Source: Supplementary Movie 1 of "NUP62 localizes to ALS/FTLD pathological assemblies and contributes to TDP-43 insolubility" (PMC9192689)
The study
The authors study NUP62, a protein of the nuclear pore's central channel, and TDP-43, an RNA-binding protein that is mainly nuclear but forms cytoplasmic inclusions in the neurodegenerative diseases ALS and FTLD. They use patient tissue, neurons, mice, flies and cultured cells.

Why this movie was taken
It belongs to live imaging of human HEK293 cells co-transfected with two fluorescent reporters, to follow NUP62 assemblies in the cytoplasm over time, with or without TDP-43. Red is mRuby-NUP62; green is eGFP-TDP-43 (wild type). Single view, laser scanning confocal, 40x oil objective, 37 °C and 5% CO2. The stated interval is 5 min over a 15 h session; the printed clock (h:min:s) runs from about 5:01 to 14:51, and the 129 frames suggest slightly closer spacing. Imaging began 6 h after transfection by the text, 3 h by the figure legend. Scale bar 4 µm.

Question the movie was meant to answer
How do cytoplasmic mRuby-NUP62 structures behave over hours in shape, number, movement and persistence, and where is the eGFP-TDP-43 signal relative to them?

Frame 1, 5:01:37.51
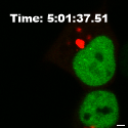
NUP62 is an FG-repeat nucleoporin that normally sits with NUP58 and NUP54 in the central channel of the nuclear pore, where its disordered FG domain helps form the selective barrier that import receptors cross. TDP-43 depends on that route: it carries a nuclear localisation signal, is imported by importins, and stays mostly in the nucleus bound to RNA. Both proteins have low-complexity regions prone to self-association, so the experiment asks what excess NUP62 does when it collects outside the pores, and whether TDP-43 joins it.

In the upper cell, mRuby-NUP62 has already condensed in the cytoplasm: one irregular assembly about 4 µm across lies against a shallow indentation of the nucleus, with several smaller, dimmer foci nearby and only a faint dispersed pool. No clear nuclear rim of mRuby-NUP62 shows, although the bright assembly may set a display range that hides it. The lobed outline of the large body suggests either merging droplets or a stiffer aggregate; one frame cannot decide.

eGFP-TDP-43 is still where healthy cells keep it, filling both nuclei, thinner in what are probably nucleoli, with a few small nuclear puncta in the upper cell. None is evident in the NUP62 assemblies, so import and retention appear largely intact.

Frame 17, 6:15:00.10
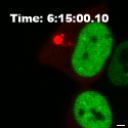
The NUP62 assembly is behaving like a viscous liquid, which favours merging droplets over the stiff aggregate I left open. In the upper cell, the body looks rounder at 5:06 to 5:10, abuts small foci at 5:24, is elongated at 5:29 and 5:33, then is nearly circular at 5:38 and keeps a round core of about 4 µm afterwards. Fusion followed by surface-tension relaxation over about 10 min would explain this, though a changing section through a lobed body could also do so. Another focus now abuts the body, without visible fusion yet.

The droplet has also moved several micrometres away from the nucleus, then shifted about 6 µm between 6:01 and 6:05, so it is not anchored to the envelope. The shallow indentation facing it comes and goes until at least 5:29, which leaves pressing possible, but at 6:05 the nucleus notches on its opposite side, where no droplet is visible.

Dispersed mRuby-NUP62 doubles without droplet shrinkage, probably from continued expression rather than dissolution. Nuclear eGFP-TDP-43 rises by nearly a fifth in the upper cell and about a third in the lower one, while the upper cell's faint cytoplasmic haze halves toward background, as ongoing import of new protein would produce. TDP-43 shows no clear enrichment in the droplet once it lies well away from the nucleus.

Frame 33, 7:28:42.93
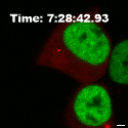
The upper cell's NUP62 droplet is persistent but mobile, and its absence now is better read as a move out of the focal plane than as dissolution. It had already blurred at 6:19 and 6:28, either side of a sharp view at 6:24, then returned at 6:33 and by 6:38 was a sharp, round body about 8 µm from its 6:15 position, beside the nucleus. It was still about 4 µm across and in focus at 7:24, and vanished within one frame, under 5 min, with no gradual shrinkage. The nucleus has turned markedly since 7:14, so cytoplasmic rearrangement may have carried the droplet up or down. One section cannot exclude rapid dissolution.

Small foci fluctuate, with few left in this plane; some may have fused, but no merger is resolved. Dispersed mRuby-NUP62 climbed by more than a third while the droplet was still present, supporting continued expression. The lower cell also has an assembly beside its nucleus.

eGFP-TDP-43 remains nuclear in both cells, without visible enrichment in NUP62 assemblies. The right-hand neighbour's nuclear signal strengthens, through expression or a focus change, so TDP-43 is still retained in nuclei as NUP62 accumulates.

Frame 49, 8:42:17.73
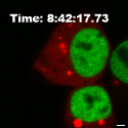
The upper cell's NUP62 droplet very probably persisted, supporting focal drift over dissolution. A blurred body returns by 7:42, and by 8:00 a sharp sphere of about 4 µm, its earlier size, lies beside the nucleus. From 8:10 to 8:24 only irregular or clustered foci occupy that site, but at 8:28 a similar sphere sits about 9 µm away while the cluster is still there, which argues against the sphere having broken up into it. The sphere is out of view at 8:33, sharp again at 8:37 over almost the same place as the cluster, and out again now. Switching between sphere and cluster within 5 min is far easier to explain by focus than by repeated dissolving and re-forming, although identity is inferred across gaps. Its roundness fits a surface-tension-shaped condensate, probably carried by cytoplasmic flow or cell movement.

Small foci coexist with it rather than all being absorbed, so contact probably limits coalescence. The lower cell also keeps two separate round droplets near its nucleus, and foci appear near the right-hand neighbour. Dispersed mRuby-NUP62 rises by about another third, consistent with continued expression.

The upper nucleus folds deeply at 7:42 on the side away from the visible assemblies, then rounds by 7:51, so nuclear deformation need not reflect droplet pressure. eGFP-TDP-43 remains nuclear, without detectable droplet enrichment.

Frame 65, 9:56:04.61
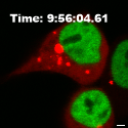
The upper cell's large NUP62 assembly is again a stable sphere, supporting persistence with focal drift. A sharp body is in view at 8:46, only blurred foci show from 8:51 to 9:05, and from 9:09 a sharp body about 4 µm across is back. By 9:33 it sits against the nucleus and stays there, blurring briefly at 9:46. Its size and roundness match the earlier droplet.

Smaller foci gather into an irregular chain that touches it, in projection at least, by 9:42, yet an elongated piece lies apart at 9:56. My suggestion that contact limits coalescence is therefore weakened: some assemblies probably fuse slowly or have stiffened, unless they only overlapped in depth. Dispersed mRuby-NUP62 rises until about 9:42, reaching roughly five times its 5:01 level, then levels off, so synthesis may now be balanced by loss.

The cell meanwhile draws out a long, thin process from about 9:19 as its lower edge becomes concave, and this remodelling probably moves nucleus and droplets together. The nucleus notches on the side away from the large droplet, again arguing against simple droplet pressure. eGFP-TDP-43 remains nuclear; mixed signal occurs only where droplets meet nuclear edges, in both cells, and probably reflects optical overlap rather than recruitment.

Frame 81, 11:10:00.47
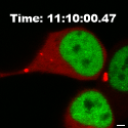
The upper cell loses its large NUP62 sphere from view and carries the remaining assemblies with its changing shape. The sphere is still sharp against the nucleus at 10:00, is a blurred patch among small foci at 10:05 to 10:09, and has not been seen clearly since. Such abrupt loss fits focal drift, but this absence, over an hour, is already longer than the earlier ones of about 35 min or less, so dissolution or breakup deserves real weight. The smaller foci number about ten between 10:00 and 10:42, sit nearer the base of the process by 10:46, and are down to a few at 11:10, one of them at the neck of the process, probably moved by cytoplasmic flow as the cell tapers.

Dispersed mRuby-NUP62 stays level, so it gives no sign of a large release. The right-hand neighbour holds a dense, elongated assembly, over 4 µm long, in very dim cytoplasm. A simple one-component condensate should buffer its dilute pool at a similar concentration in every cell, so local partners or slow exchange probably matter. That body is elongated at 10:56, 11:05 and 11:10 but compact at 11:00, so tilt or focus changes its outline; slow fusion or stiffening remains possible.

The upper nucleus loses its notch by 10:19, notches again on the same side at 10:37 to 10:42, recovers, and briefly indents toward the process at 11:05, so these deformations are reversible and recurrent. eGFP-TDP-43 remains nuclear, with none detectable in the neighbour's well-separated assembly.

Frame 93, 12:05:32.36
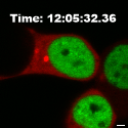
The upper cell is remodelling its shape, and its NUP62 assemblies shift with the cytoplasm. Its edge opposite the neighbour draws into a concave arc, a second thin process extends from the upper corner by 11:51, and the nucleus moves about 5 µm toward these processes. Such arcs usually form where cortical tension pulls between adhesions, which probably applies here.

The focus has left the process neck by 11:14. Round droplets of 2 to 2.5 µm are in view at 11:33 and from 11:46, and one abuts the nucleus from 11:56. They may be different bodies from the 4 µm sphere, off-centre slices of it, or what remains after it shrank. No fusion is resolved.

The neighbour's assembly looks compact at 11:28 yet elongated again by 11:33, so it had probably tilted rather than rounded, strengthening the case for slow fusion or stiffening. It then blurs and dims from 11:56, suggesting defocus, although dissolution remains possible.

Dispersed mRuby-NUP62 stays level. eGFP-TDP-43 stays nuclear, even with a droplet against the nuclear edge.

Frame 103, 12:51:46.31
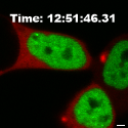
The upper cell is shifting away from its neighbour and stretching its nucleus toward the two processes: the nucleus's leading end advances about 10 µm, its trailing end only about 4 µm. A notch about 1 µm deep opens near the trailing end at 12:33; by 12:37 a 3 µm cleft cuts the leading half, and by 12:42 it has narrowed the leading end into a small lobe on a short neck. The outline has largely relaxed by 12:47, with a shallow notch again at 12:51. Local cytoskeletal force on a compliant nucleus would explain this, though rotation through the plane may exaggerate it. The main clefts face away from the upper cell's visible NUP62 droplets, so they probably did not cause them, although at 12:42 the far side of the lobe also curves in, beside a blurred droplet. eGFP-TDP-43 shows no cytoplasmic rise, giving no sign of a major envelope leak, although RNA binding could hide a brief one.

The roughly 2.5 µm NUP62 droplet touches the nucleus at 12:28, separates by 12:33 to 12:37 and then blurs out of view, so contact is transient. The neighbour's assembly returns by 12:28, supporting defocus over dissolution; it is clearly lobed at 12:33 to 12:37 and again changes outline, leaving slow fusion or tilting open. The lower cell's focus near its margin also lacks detectable TDP-43.

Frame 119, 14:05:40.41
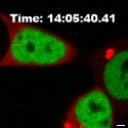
The neighbour's NUP62 assembly now looks more like a stiffened body, or a cluster of droplets that fuse slowly, than a simple liquid. It sharpens by 13:10 to 13:14 and is still elongated at 14:05, between 5 and 6 µm long in most views and knobbly in many, though smooth-edged at 13:37. Tilting may explain its narrower profile at 13:28, but surface tension has not rounded it in almost an hour, whereas the upper cell's body became circular within about 10 min early on. Its brighter, larger section probably reflects focus more than growth. The surrounding pool is still only about a third as bright as the upper cell's.

The upper cell keeps moving away from this neighbour. Its nuclear lobe reappears at 13:05 and relaxes by 13:14, then the trailing end catches up as the nucleus shortens. Only small, transient foci show there. No body near 4 µm has come into view since 10:05, about four hours, although earlier the sphere was never out of sight for much more than half an hour. Dissolution or breakup is therefore now at least as likely as drift, with the caveat that the leading part of the cell is leaving the imaged field. Foci reappear in the lower cell from about 13:24.

eGFP-TDP-43 stays nuclear, with none detectable in the neighbour's well-resolved assembly.

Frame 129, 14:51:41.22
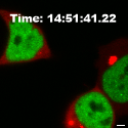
The upper cell is pulling in its trailing end, and its nucleus folds but does not divide. That end retracts about 12 µm, nearly half of it in the last 9 min, so withdrawal has sped up roughly threefold, probably as adhesions release under contractile tension. At 14:42 a cleft holding dispersed mRuby-NUP62 separates two apparent nuclei, yet by 14:47 they are continuous again except for a notch, which remains at 14:51. Persistent nucleoli and the lack of eGFP-TDP-43 release argue against mitosis; the lobes were probably joined outside the plane. No large NUP62 body lies at the cleft, so cytoskeletal force is likelier.

The neighbour's assembly becomes smoother by 14:37 but remains elongated, about 5 µm long and half again as long as wide. This tempers my stiffening reading: it may be a very viscous condensate relaxing slowly, though tilt can also smooth its outline. The lower cell's foci fade and return, as focal drift would produce.

A bright eGFP-TDP-43 punctum shows in the neighbour's nucleus at 14:24 and persists from 14:37. TDP-43 otherwise remains diffusely nuclear, without detectable recruitment to NUP62 assemblies by the movie's end.

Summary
NUP62 normally lines the nuclear pore's central channel, through which importins carry TDP-43. In these transfected HEK293 cells, mRuby-NUP62 had already condensed in the cytoplasm at 5:01. The upper cell's lobed assembly was elongated at 5:29 to 5:33 and circular at 5:38, as a viscous droplet would be after fusion. A sphere of constant size, about 4 µm, then moved several micrometres and left and re-entered the focal plane, never sharp again later than about 35 min after leaving, until 10:00. After that, no body larger than about 2.8 µm was seen in that cell. Dispersed mRuby-NUP62 rose about fivefold until about 9:42, probably from continued expression, then levelled off. From 10:56 the right-hand neighbour showed an elongated assembly that was still about 5 µm long at 14:51, so assemblies probably differ in viscosity or stiffness. The upper cell extended processes from about 9:19, moved away from its neighbour after 12:05 and retracted its trailing end by 14:51, while its nucleus folded reversibly. eGFP-TDP-43 stayed nuclear throughout, after a faint cytoplasmic haze faded in the first hour, so its import and retention appear largely intact.

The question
The movie answers this partly. NUP62 assemblies range from small foci to bodies of 4–6 µm. They move, sometimes touch nuclei briefly, and can round up (5:33 to 5:38) or stay elongated (13:14 to 14:51). Assemblies as a class persist for hours. The short disappearances before 10:00 are mostly focal, because sphere and cluster alternated within 5 min (8:28 to 8:46). The loss after 10:05 lasted nearly five hours, so dissolution or breakup is likely, as the authors' description of these structures as reversible suggests, but one optical section and a cell leaving the field cannot prove it. Merging is inferred, never resolved.

TDP-43's location is clearer: it is nuclear in all three cells, with none detectable in well-separated assemblies (6:15, 11:10, 14:51). The authors' companion movie shows that recruitment would be visible: a cell with abundant cytoplasmic eGFP-TDP-43 holds a rough, co-enriched body that grows and lasts the whole session. With so little cytoplasmic TDP-43 here, this movie does not test whether the two proteins can mix; in HEK293T cells, TDP-43 with a mutated nuclear localisation signal does colocalise with Nup62 (PMC9733332).

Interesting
The neighbour keeps a large NUP62 assembly in dim cytoplasm, while the upper cell holds a pool about three times brighter with few foci (14:05, 14:51). Saturation may depend on partners such as NUP58 and NUP54, or on import receptors: KPNB1 shrinks Nup62 aggregates in HEK293T cells (PMC9733332), and modifications and transport receptors keep FG nucleoporins soluble in worms (PMC10308366). The contrast is clear, the cause uncertain; calibrated volumetric imaging with varied partner levels would test it.

One assembly rounds within about 10 min, while the neighbour's stays elongated for hours. Condensates may harden with age or differ in composition. I am moderately confident, since tilt and focus confound shape; FRAP against assembly age, with three-dimensional tracking, would help.

The upper nucleus folds deeply and recovers (7:42, 12:42, 14:42) without visible eGFP-TDP-43 release. Contractile force on a compliant envelope is likely, and excess NUP62 might soften it, which is a guess. Untransfected controls, myosin inhibition, lamin imaging and a freely diffusing nuclear leak reporter would separate these.

